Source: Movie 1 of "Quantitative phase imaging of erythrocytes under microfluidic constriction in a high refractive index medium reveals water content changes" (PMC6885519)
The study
The authors push stored human red blood cells from two healthy donors through narrow channels and measure them by quantitative phase microscopy, a label-free holographic method, at several storage times. The medium is 20% bovine serum albumin, with a high refractive index (1.372).

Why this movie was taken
It is the example transit of one cell; its donor and storage day are not stated. Top: phase image of the channel, about 3.2 µm high, with a constriction 4 µm wide. Bottom left: the same cell, digitally refocused and segmented. Colour is phase (-1.5 to 2 rad), which depends on cell thickness and on the refractive index difference from the medium; it is not a stain. Bottom right: a plot, filled in over time, of optical volume (OV, fL), which is optical path length summed over the cell. Printed clock 0 to 1344 ms, about 14 ms per frame. Scale bars 5 µm (from the matching figure).

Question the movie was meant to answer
Does the cell's optical volume change during its passage through the channel, and if so, when and how?

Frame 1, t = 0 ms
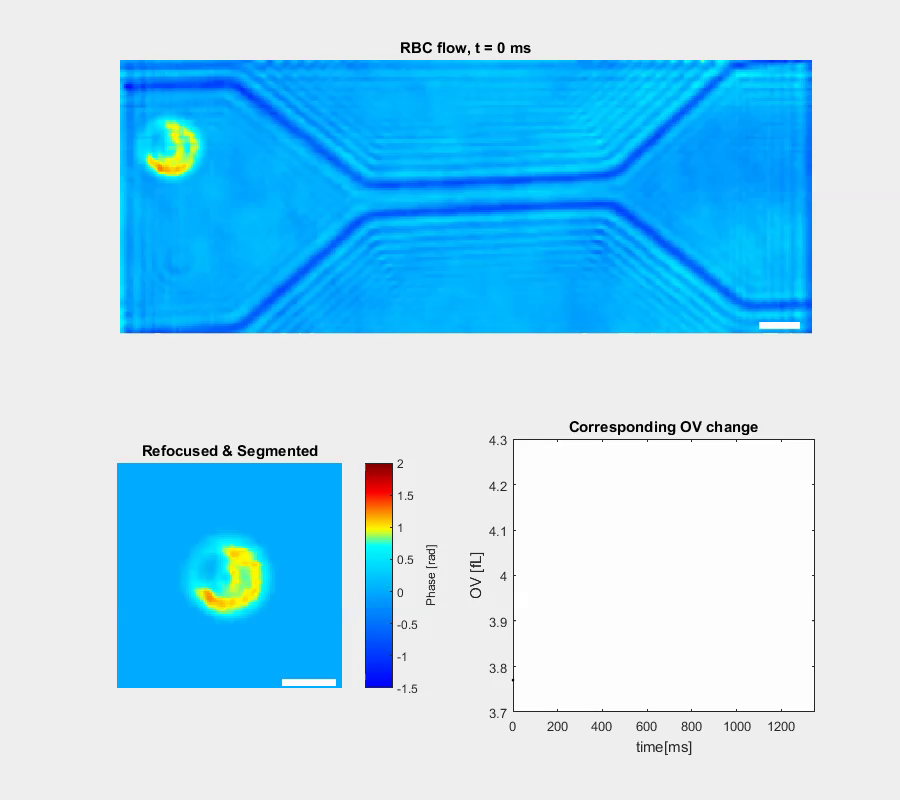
The system is a single human red blood cell: a flexible membrane and spectrin skeleton around a concentrated haemoglobin solution, with no nucleus. Its excess surface area over volume lets it fold through capillaries narrower than itself. Its membrane also passes water quickly through aquaporin-1, and ions through regulated channels such as mechanosensitive Piezo1, so squeezing could in principle change its contents as well as its shape.

The experiment tests this with optical volume, which is cell volume times the refractive index difference from the medium. Pure reshaping should leave it unchanged. Because the albumin medium has a higher index than water, losing water while keeping haemoglobin would raise optical volume, and losing haemoglobin would lower it.

The cell is now uncompressed in the wide inlet, about 7.5 µm across, nearly twice the constriction's width, so it must deform to enter. The low ceiling probably holds it roughly flat. Its phase forms a thick crescent around an off-centre thin region, a lopsided version of the usual dimpled disc, perhaps from tilt, flow or a storage-related shape change; one frame cannot tell. The first optical volume point, about 3.77 fL, is a starting value, with measurement scatter still unknown.

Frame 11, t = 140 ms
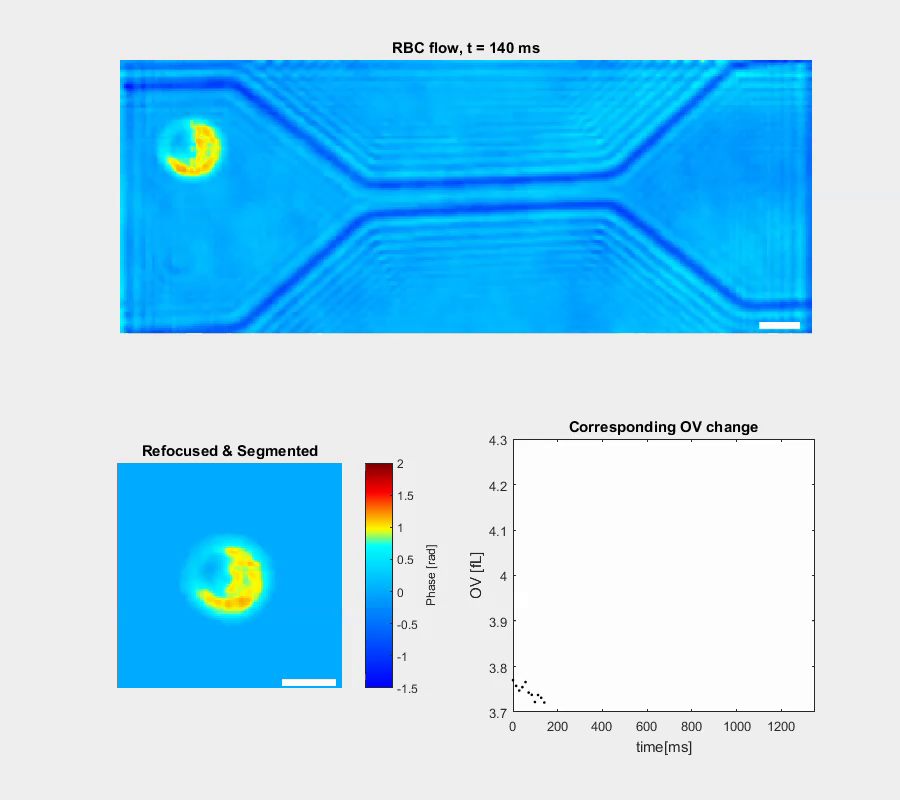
The cell is still being carried passively down the wide inlet, not yet squeezed. It has advanced only about 2.5 µm (roughly 18 µm/s) toward the constriction and keeps its rounded outline. Its thick crescent stays on the leading side without turning, so the cell is not tumbling. A fixed lopsided shape or a steady tilt now seems likelier than a passing wobble. Within the crescent, phase fades at the trailing tip and fills in at the leading side, probably because the fluid haemoglobin solution and soft membrane are shifting slightly under gentle shear.

Optical volume drifts from about 3.77 to 3.72 fL, just over 1%, with point-to-point scatter of 0.01–0.02 fL. This precedes any wall squeeze, so confinement in the constriction cannot be its cause. A water gain of roughly 1 fL could produce such a fall, but so could small errors in the background or cell boundary. It is best treated as baseline variation against which to judge the squeeze.

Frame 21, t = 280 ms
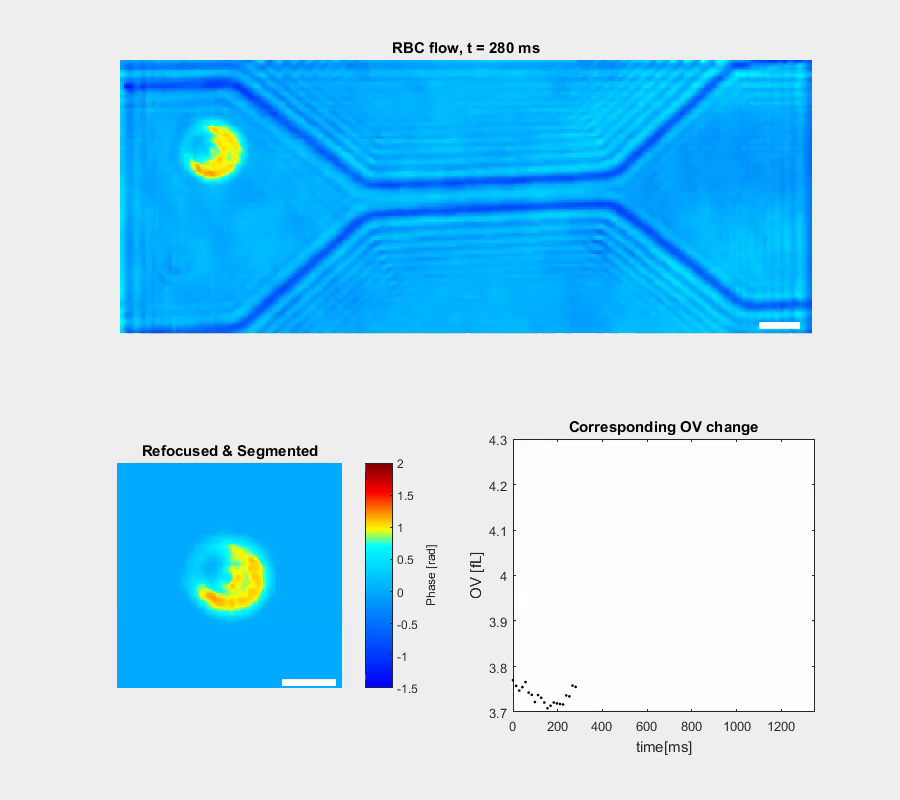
The red cell is still riding the inlet flow passively, at the same speed of about 18 µm/s. It now reaches the start of the taper but remains a few micrometres clear of the side walls, with a round outline. The thick crescent keeps its leading-side position, which further supports a stable lopsided shape or tilt. Its inner edge becomes more notched, so the membrane and haemoglobin solution probably still rearrange slightly within a steady overall form.

Optical volume bottoms out near 3.71 fL at about 155 ms, stays flat until about 225 ms, then recovers to about 3.76 fL, close to its starting value. This reversal argues against haemoglobin leakage, which the cell could not undo, and makes a steady water gain less likely. Slow measurement drift remains the simplest explanation, giving a working baseline of about 3.71–3.77 fL. The recovery could also be the start of a real rise, but it began without wall contact, so squeezing between the side walls did not start it.

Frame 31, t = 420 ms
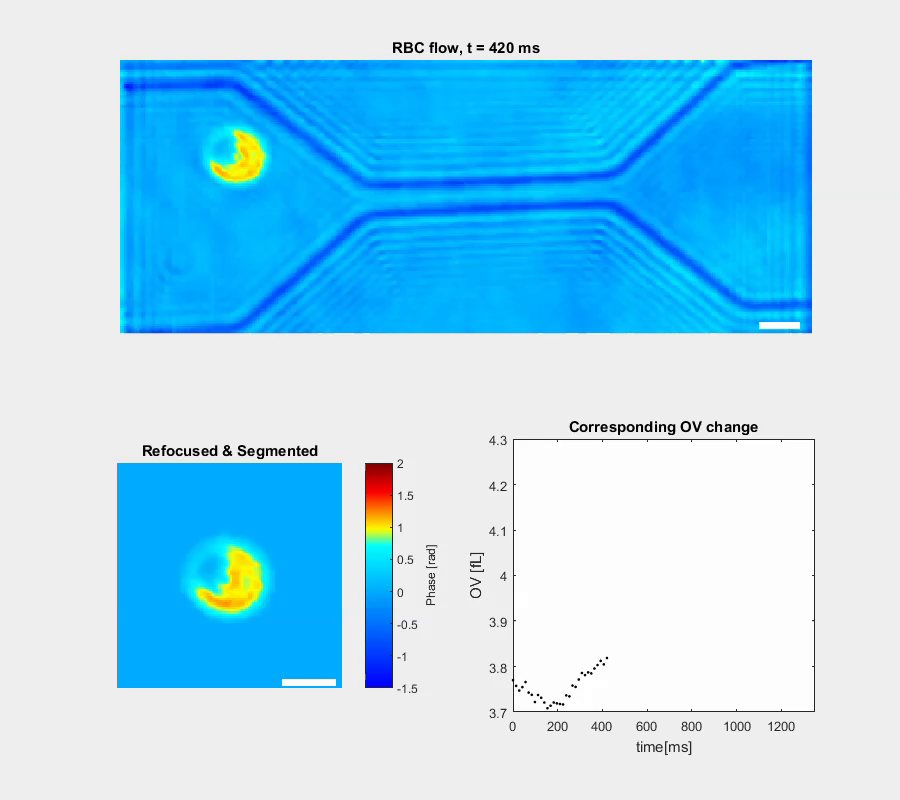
The red cell is still carried passively, now inside the inlet of the taper at about 19 µm/s and drifting slightly toward the channel axis as the flow converges. It stays round, several micrometres from the sloping wall, with its thick crescent leading, so the constriction has not yet compressed it. The middle of the crescent's inner edge fills in somewhat, probably a small redistribution of haemoglobin solution.

Optical volume nevertheless keeps climbing, pausing near 3.79 fL around 310–350 ms and reaching about 3.82 fL. This exceeds the 3.71–3.77 fL range I called baseline, so the earlier upturn was part of a sustained rise, about 3% above the minimum. Water loss of roughly 3 fL could explain it, but nothing visible supplies a driving force: flow stresses here are probably gentle, and a channel response such as Piezo1 would likely need longer to move that much water. A background phase error of only a few hundredths of a radian across the cell would suffice, so drift remains plausible.

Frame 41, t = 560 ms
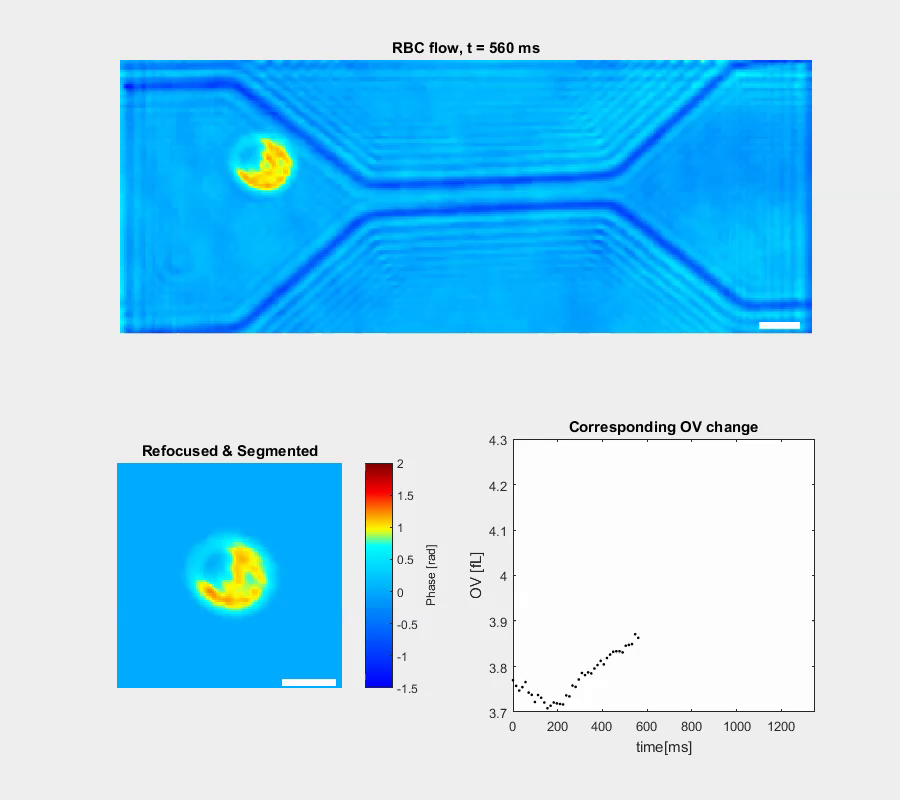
The red cell is still carried by the flow and well short of the constriction, but the converging taper now speeds it up and begins to stretch it gently. It travels about 3.4 µm in 140 ms (roughly 24 µm/s, up from 19), as expected when the same flow passes through a narrowing channel, and keeps shifting toward the axis. Its gap to the nearer sloping wall shrinks from about 3 to 2 µm. The crescent keeps leading, but the outline lengthens steadily: its length-to-width ratio, about 1.04 in the inlet, reaches about 1.10, with the long axis tilted roughly 16° toward the channel axis. The stretching part of the flow is therefore probably already extending the soft membrane and spectrin skeleton slightly, before any wall contact.

Optical volume pauses near 3.83 fL at about 450–490 ms, then climbs to about 3.87 fL, some 4% above its minimum. If real, this would need roughly 4 fL of water loss; aquaporin-1 could pass that quickly, but only with an osmotic or pressure drive that I cannot identify here. The background beside the cell also shifts by about 0.01 rad, enough to explain this interval's rise, so drift remains the simpler reading. The sustained rise still precedes any wall contact.

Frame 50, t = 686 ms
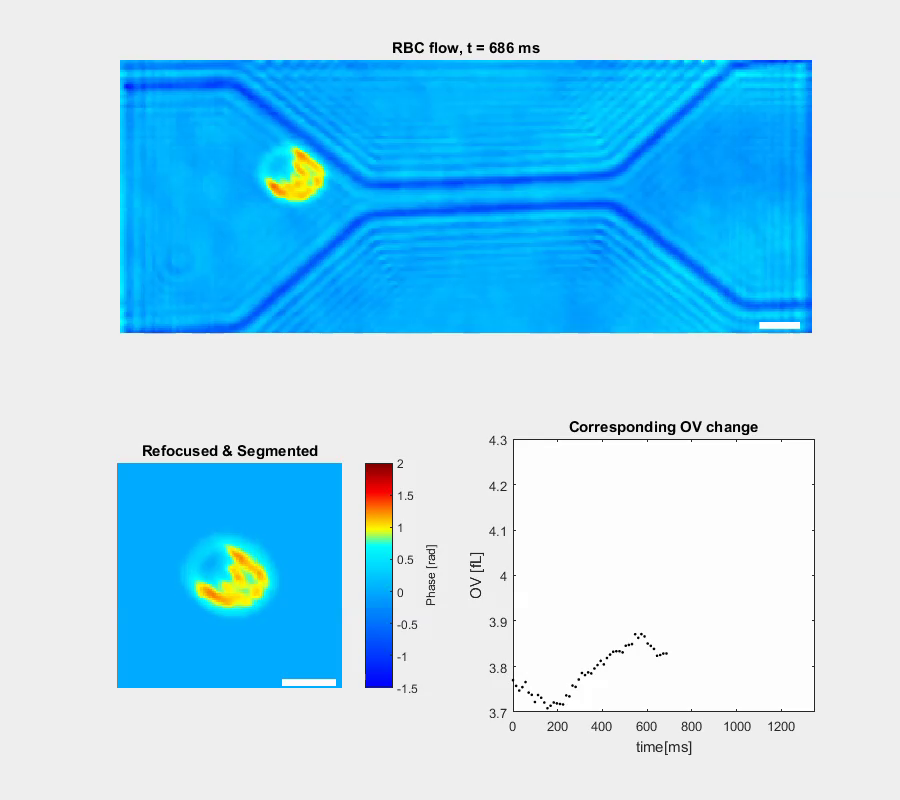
The red cell's stretching now becomes plain, as the taper carries it within about 1 µm of the nearer sloping wall. Its speed rises to about 30 µm/s, and its length-to-width ratio climbs from about 1.10 to 1.16. From roughly 640 ms the wall-facing side flattens, while the whole outline is an oval whose long axis tilts about 15°, closer to the cell's own path than to the steeper wall. The crescent gathers into brighter ridges, one of them parallel to the wall. Stretching by the converging flow, plus shear in the thin fluid layer, probably bends the soft membrane and spectrin skeleton and pushes haemoglobin solution into thicker folds. Direct contact cannot be confirmed.

Optical volume peaks near 3.87 fL until about 590 ms, falls about 1% to 3.83 fL by 645 ms, then levels off. The fall starts before the flattening is obvious, and its direction is opposite to water being squeezed out. The wall's dark fringe does not yet reach the cell, so it cannot be the cause. Summing the unrefocused channel image over the cell shows no such dip, so it is probably measurement variation; slight water gain is possible. The ridges therefore probably reflect redistribution of contents.

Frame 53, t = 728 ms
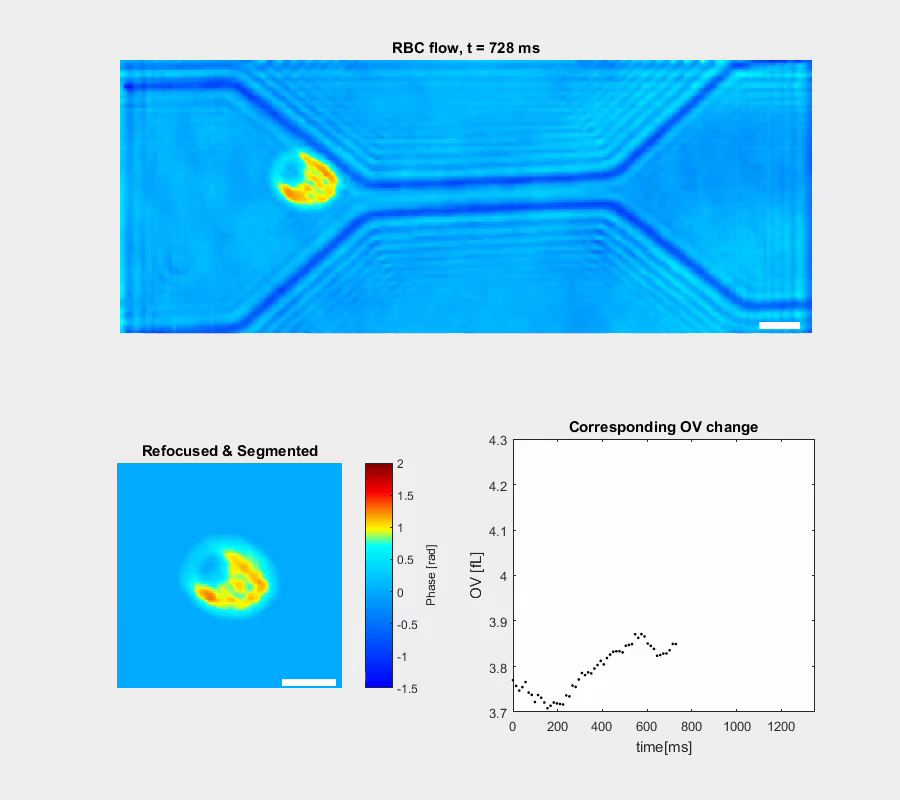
The red cell is accelerating into the narrowing end of the taper while its mild deformation deepens only slightly. It covers about 1.7 µm in 42 ms, roughly 40 µm/s compared with 30 before, and its leading edge is now about 3 µm short of the constriction mouth. It slides along the nearer wall and edges closer to it, still as a slanted oval. The thin region stays behind, on the wall-facing side, and the ridges stay ahead, so the cell has not tumbled. The wall-side ridge becomes more continuous, probably as the shear and stretching keep pressing the haemoglobin solution into membrane folds on that side.

Optical volume rises from about 3.83 to 3.85 fL, around 0.5%, barely above the scatter; as water loss it would be about 0.5 fL. The wall's dark fringe now underlies only about a twentieth of the cell, and its negative phase would lower the value if it were left in, so it does not explain the rise. True confinement has still not begun.

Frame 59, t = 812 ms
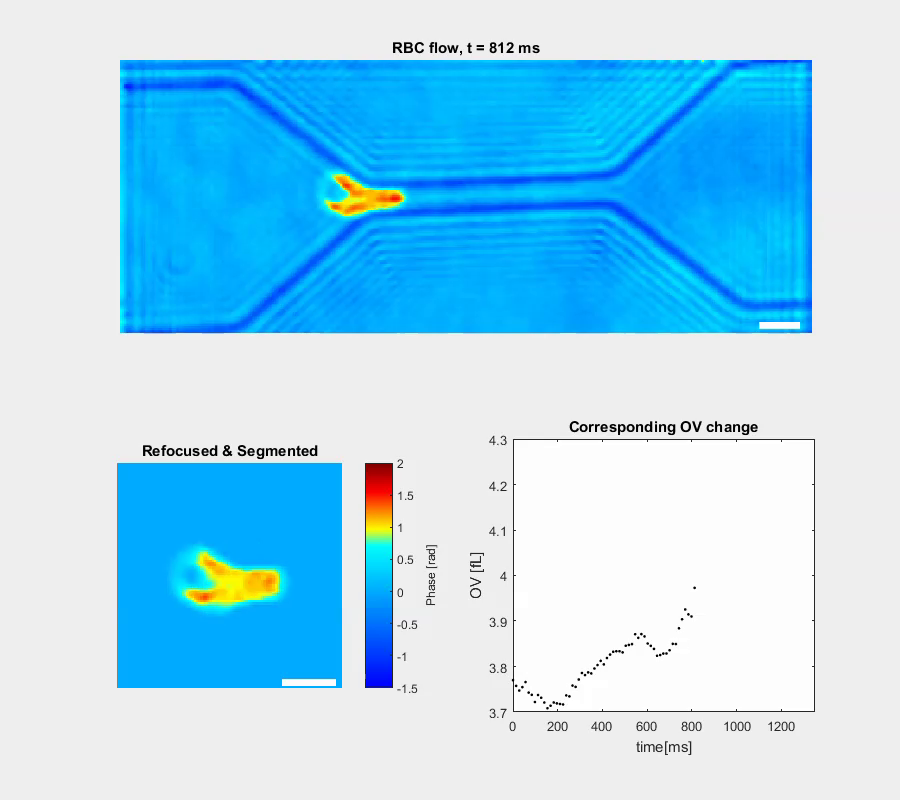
The red cell enters the constriction, squeezing in by elongating and folding rather than being stopped at the mouth. Its front reaches the mouth near 784 ms and is now about 5 µm inside, filling most of the width. The front accelerates from about 45 to 150 µm/s, outrunning the rear, so the cell stretches from about 9 to 11 µm. As it funnels in, its thick side also swings by nearly 30°, from about 40° off the channel axis to about 12°, bringing the thin region from the wall-facing rear to almost directly behind. The faster flow and the walls probably shear the spectrin skeleton and drive haemoglobin solution into the narrow front. The thin region now trails between two thick limbs, probably membrane folding inward as the sides close.

Optical volume climbs from 3.85 to about 3.92 fL before entry, pauses as the front slips in, then jumps to about 3.97 fL in the final 14 ms. As water loss, that jump would be about 1.7 fL, probably needing several atmospheres even through aquaporin-1. The wall's dark fringe now lies under part of the cell, but the segmented cell has this steady pattern removed, and leaving it in would lower the value. Errors from the steep folds, or from light scattered by cell and wall together, remain possible, as does some water loss.

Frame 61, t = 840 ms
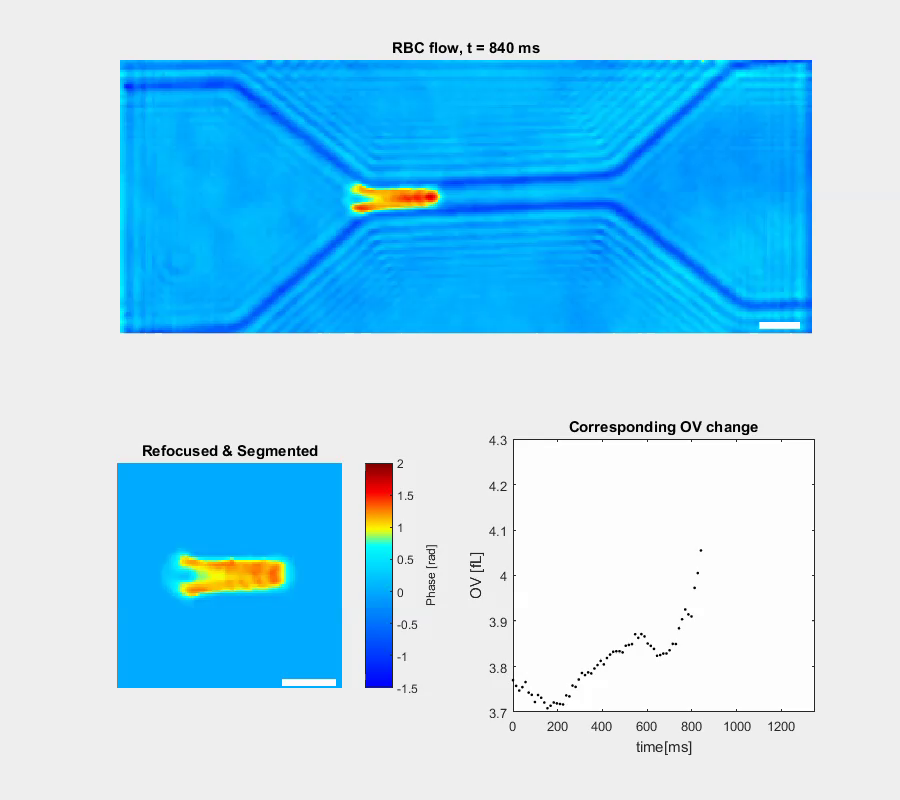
The red cell is pulled almost wholly into the constriction, and its trailing limbs fold together as the walls close around them. Its front holds about 150–165 µm/s, so its earlier acceleration has levelled off. The rear, still in the slower taper, follows at about 110 µm/s, and the cell lengthens from about 11 to 12 µm. Only the last 2 µm or so remains outside. The gap between the limbs narrows to a slit directly behind the thick front, so the cell's asymmetry is now lined up with the channel. The membrane probably folds inward and haemoglobin solution fills the space along the channel.

Optical volume rises in two further steps, from 3.97 to 4.01 to about 4.06 fL, now roughly 9% above its minimum. Its steepest rise thus coincides with confinement, unlike the slow inlet drift. As water loss, this interval would need about 2 fL. The rise persists while the fold simplifies, which weakens a fold error, and it also appears when a wider margin around the cell is counted, so faint edges becoming better captured is an unlikely cause. An error in how cell and wall together scatter light remains possible. Recovery on exit would not by itself separate this from water exchange.

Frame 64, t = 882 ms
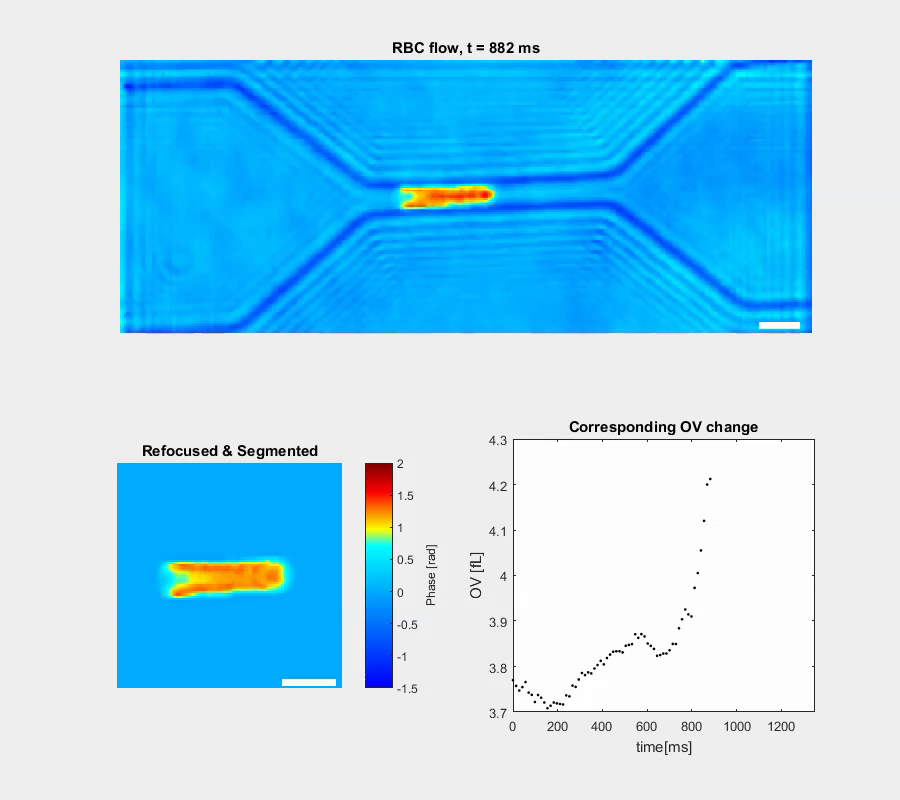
The red cell is now entirely inside the constriction, and its folded shape settles as it glides freely. Its tail clears the mouth by about 868 ms and speeds up to about 145 µm/s, nearly matching the front's steady 155–160, so stretching has almost stopped at just under 12 µm. The trailing limbs lie flat along both walls with a short notch between them and grow brighter, probably as haemoglobin solution and membrane pack into the rear.

Optical volume rises from 4.06 to 4.12 to 4.20 fL, then only to 4.21 fL, about 13% above its minimum. It slows just as the tail finishes entering, though one small step cannot establish a plateau. This tracks the confined fraction of the cell, as either squeezing or wall-related phase error could. As water loss, this interval needs about 4 fL, with several atmospheres of drive; gentle flow at these speeds probably supplies far less, so real dehydration remains possible but hard to explain by pressure alone.

